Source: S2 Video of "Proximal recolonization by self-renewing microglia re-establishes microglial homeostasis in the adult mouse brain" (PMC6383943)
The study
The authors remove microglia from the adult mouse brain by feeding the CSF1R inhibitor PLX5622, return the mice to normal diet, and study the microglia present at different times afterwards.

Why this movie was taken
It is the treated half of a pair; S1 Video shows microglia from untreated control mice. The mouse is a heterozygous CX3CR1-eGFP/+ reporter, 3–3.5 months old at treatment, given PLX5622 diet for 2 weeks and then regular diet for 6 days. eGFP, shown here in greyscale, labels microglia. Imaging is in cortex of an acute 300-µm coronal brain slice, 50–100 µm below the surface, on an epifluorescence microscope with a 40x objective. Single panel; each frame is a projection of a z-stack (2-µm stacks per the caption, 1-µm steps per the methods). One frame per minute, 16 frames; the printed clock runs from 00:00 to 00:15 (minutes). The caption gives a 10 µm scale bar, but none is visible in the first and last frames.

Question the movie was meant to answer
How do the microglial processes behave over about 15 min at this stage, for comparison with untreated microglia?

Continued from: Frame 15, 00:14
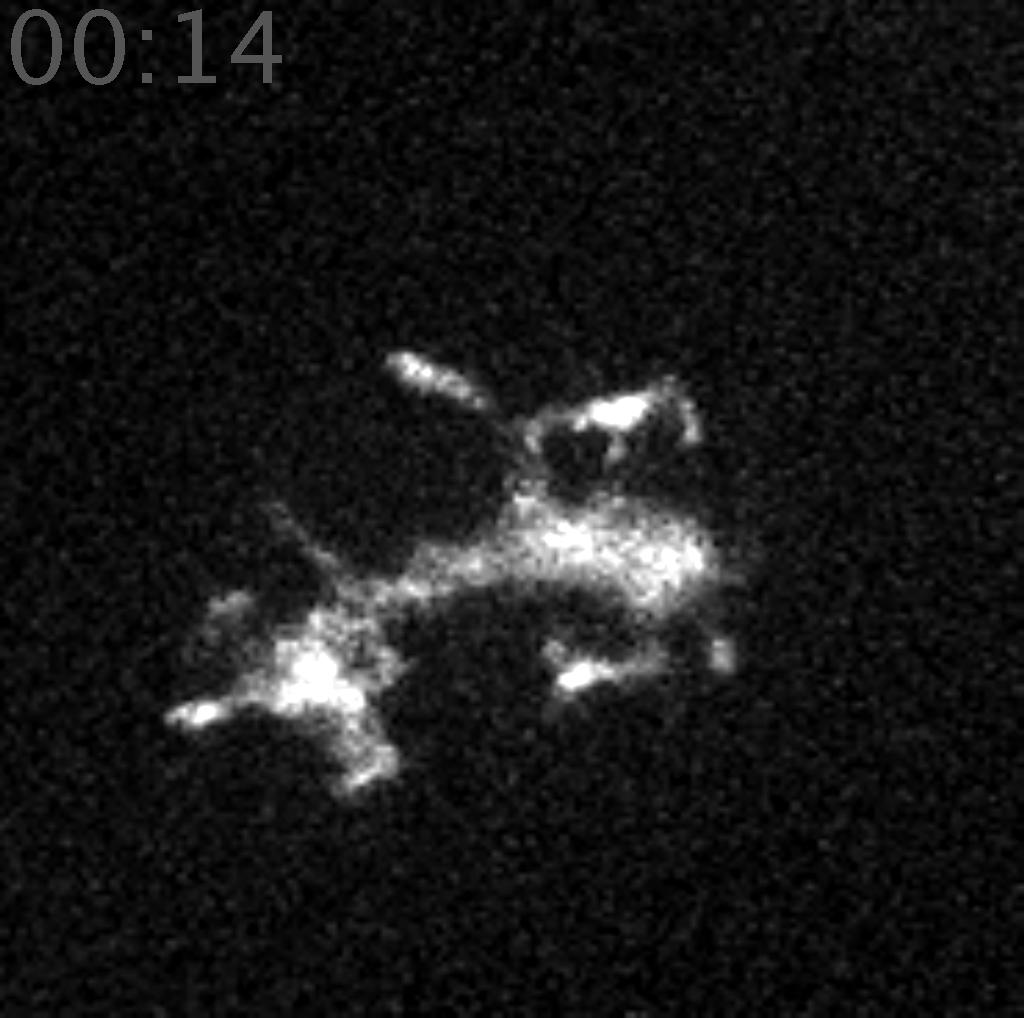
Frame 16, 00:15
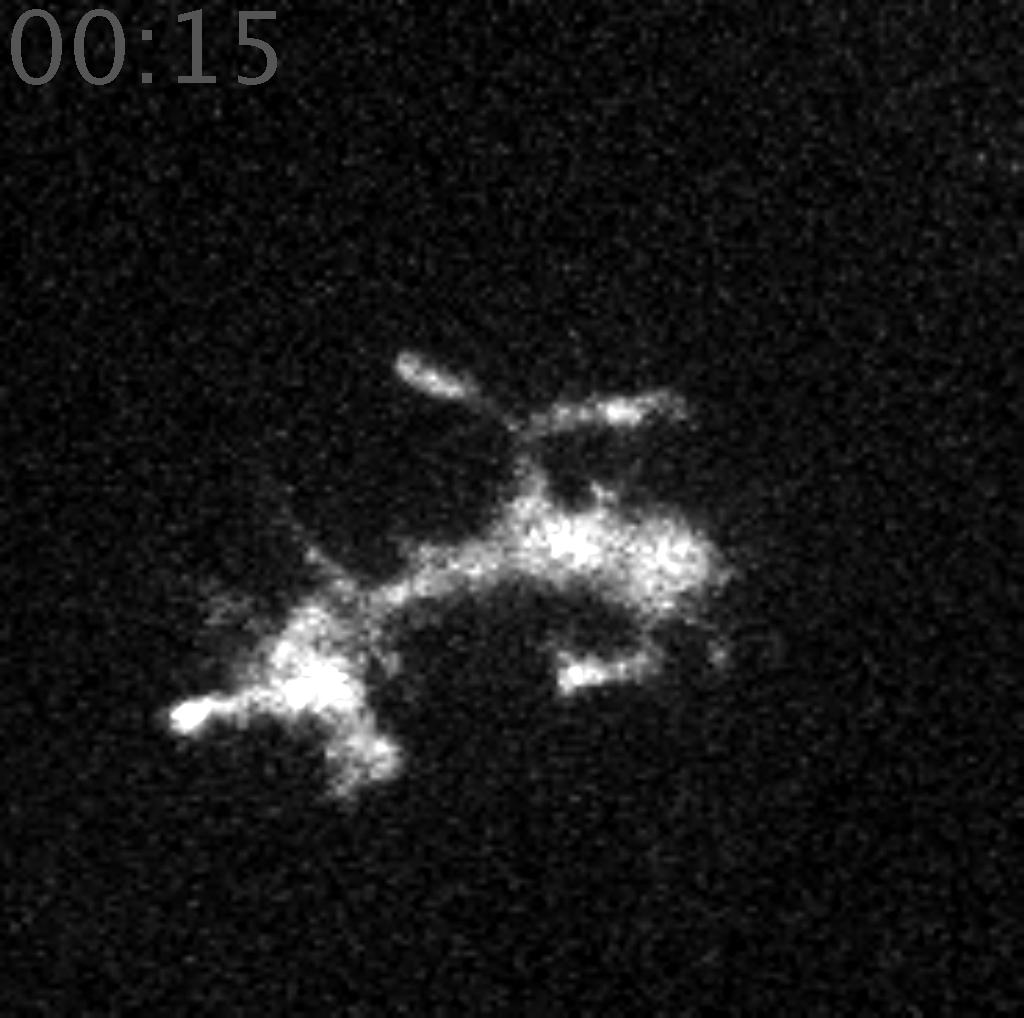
The microglial cell withdraws several of its newest protrusions within this last minute while strengthening others, so tip turnover continues to the end. At the forked end, the curved lobe fades to haze and the loop with the dim centre breaks up without visible cargo, which fits a transient ruffle or fold better than a phagocytic cup. The outer arm's tip thickens and the lower arm's hook broadens into a pad, perhaps taking up cytoplasm from the lost folds.

The upper branch thins and loses both its curled end and its stub toward the soma. A small bud now rises from the soma opposite that stub, either new outgrowth or a remnant of a brief bridge. The trunk's fine process fades distally, and the bar below the soma loses its spur.

Across 15 minutes, this cell probes briskly from an anchored soma, without a shared direction from minute to minute, although its cytoplasm has built up at the forked end. It turns over about twice as much of its process area per minute as the untreated cell in the paired movie, so its motility is vigorous and looks less stable than that control. One cell on each side cannot establish a treatment effect.

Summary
After CSF1R inhibition and 6 days of recovery, this eGFP-labelled microglial cell keeps its soma and main trunk nearly fixed (the soma shifts by less than a tenth of its length) while remodelling its process tips. Local actin turnover probably drives this, as in other microglia, though eGFP shows only cytoplasm. By 00:02, tips were already extending, retracting and swelling within single minutes. The brightest bulb split into two arms by 00:04, gained signal until 00:05, traded arms by 00:06 and was compact again at 00:08. It was a slim rod by 00:12 and shorter and dimmer at 00:15. The forked end repeatedly withdrew and regrew its outer arm, spread sheet-like folds around 00:10 and 00:14, and ended larger and brighter. The hooked tip below the soma was a bar at 00:10, re-formed its hook by 00:12, and was a bar again at 00:15. Folds that enclosed dim centres collapsed without visible cargo, so phagocytosis is unsupported. The probing showed no shared direction minute to minute, and the soma did not migrate.

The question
The movie answers this for one cell. At day 6 its processes are highly motile: each minute it gains and loses about a third of its process area, and only about a quarter of the starting area is still occupied at 00:15. The untreated cell in the paired control movie has longer, thinner processes that mostly hold their course; it gains and loses about 15–20% per minute and keeps about half. This cell is therefore motile without a finely branched arbor, and its tips are less stable than the control's. In vivo, motility recovers as microglia repopulate, and by 21–30 days it does not differ from baseline (PMC8341987). One cell per condition cannot show whether the difference is typical, and thick, short processes change fractional turnover. No scale bar is visible, so speeds in micrometres cannot be given; minute sampling, depth changes, the projection and slice injury add uncertainty.

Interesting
1. The arbor becomes lopsided: the forked end's signal rises about 2.5-fold between 00:00 and 00:15, while processes at the soma's far end wane after about 00:07 and the cell's total signal stays nearly constant. This suggests redistribution of cytoplasm, perhaps early polarisation toward a cue or vacant territory, but chance or focal drift remains possible. Confidence: moderate for the change, low for the cause. Test: hours-long in vivo imaging of many cells beside vessels and neighbours.

2. The brightest bulb outshines the soma at 00:00, gains over half again by 00:05 as a neighbouring tip disappears, then falls to about a quarter of its starting signal while the soma stays bright, so uniform bleaching is unlikely. Bulbs may be transient cytoplasmic reservoirs; depth could also contribute, and the bulb saturates the display at first. Confidence: moderate. Test: photoactivatable GFP to track flow, with a membrane marker and confocal imaging.

3. Lost protrusions return to the same sites. The forked end's outer arm regrows repeatedly (00:03, 00:06, 00:10, 00:12, 00:14), the stalked knob of 00:07–00:10 occupies the place of a tip lost at 00:03, and the trunk's twig and the hook's prong also re-form in place. A lasting thin stalk, a stable microtubule base or a persistent local cue could set these sites. Confidence: moderate for recurrence, low for mechanism. Test: image actin and microtubules together, and block P2Y12, which stops ATP-directed outgrowth but spares baseline surveillance (PMC5783715).

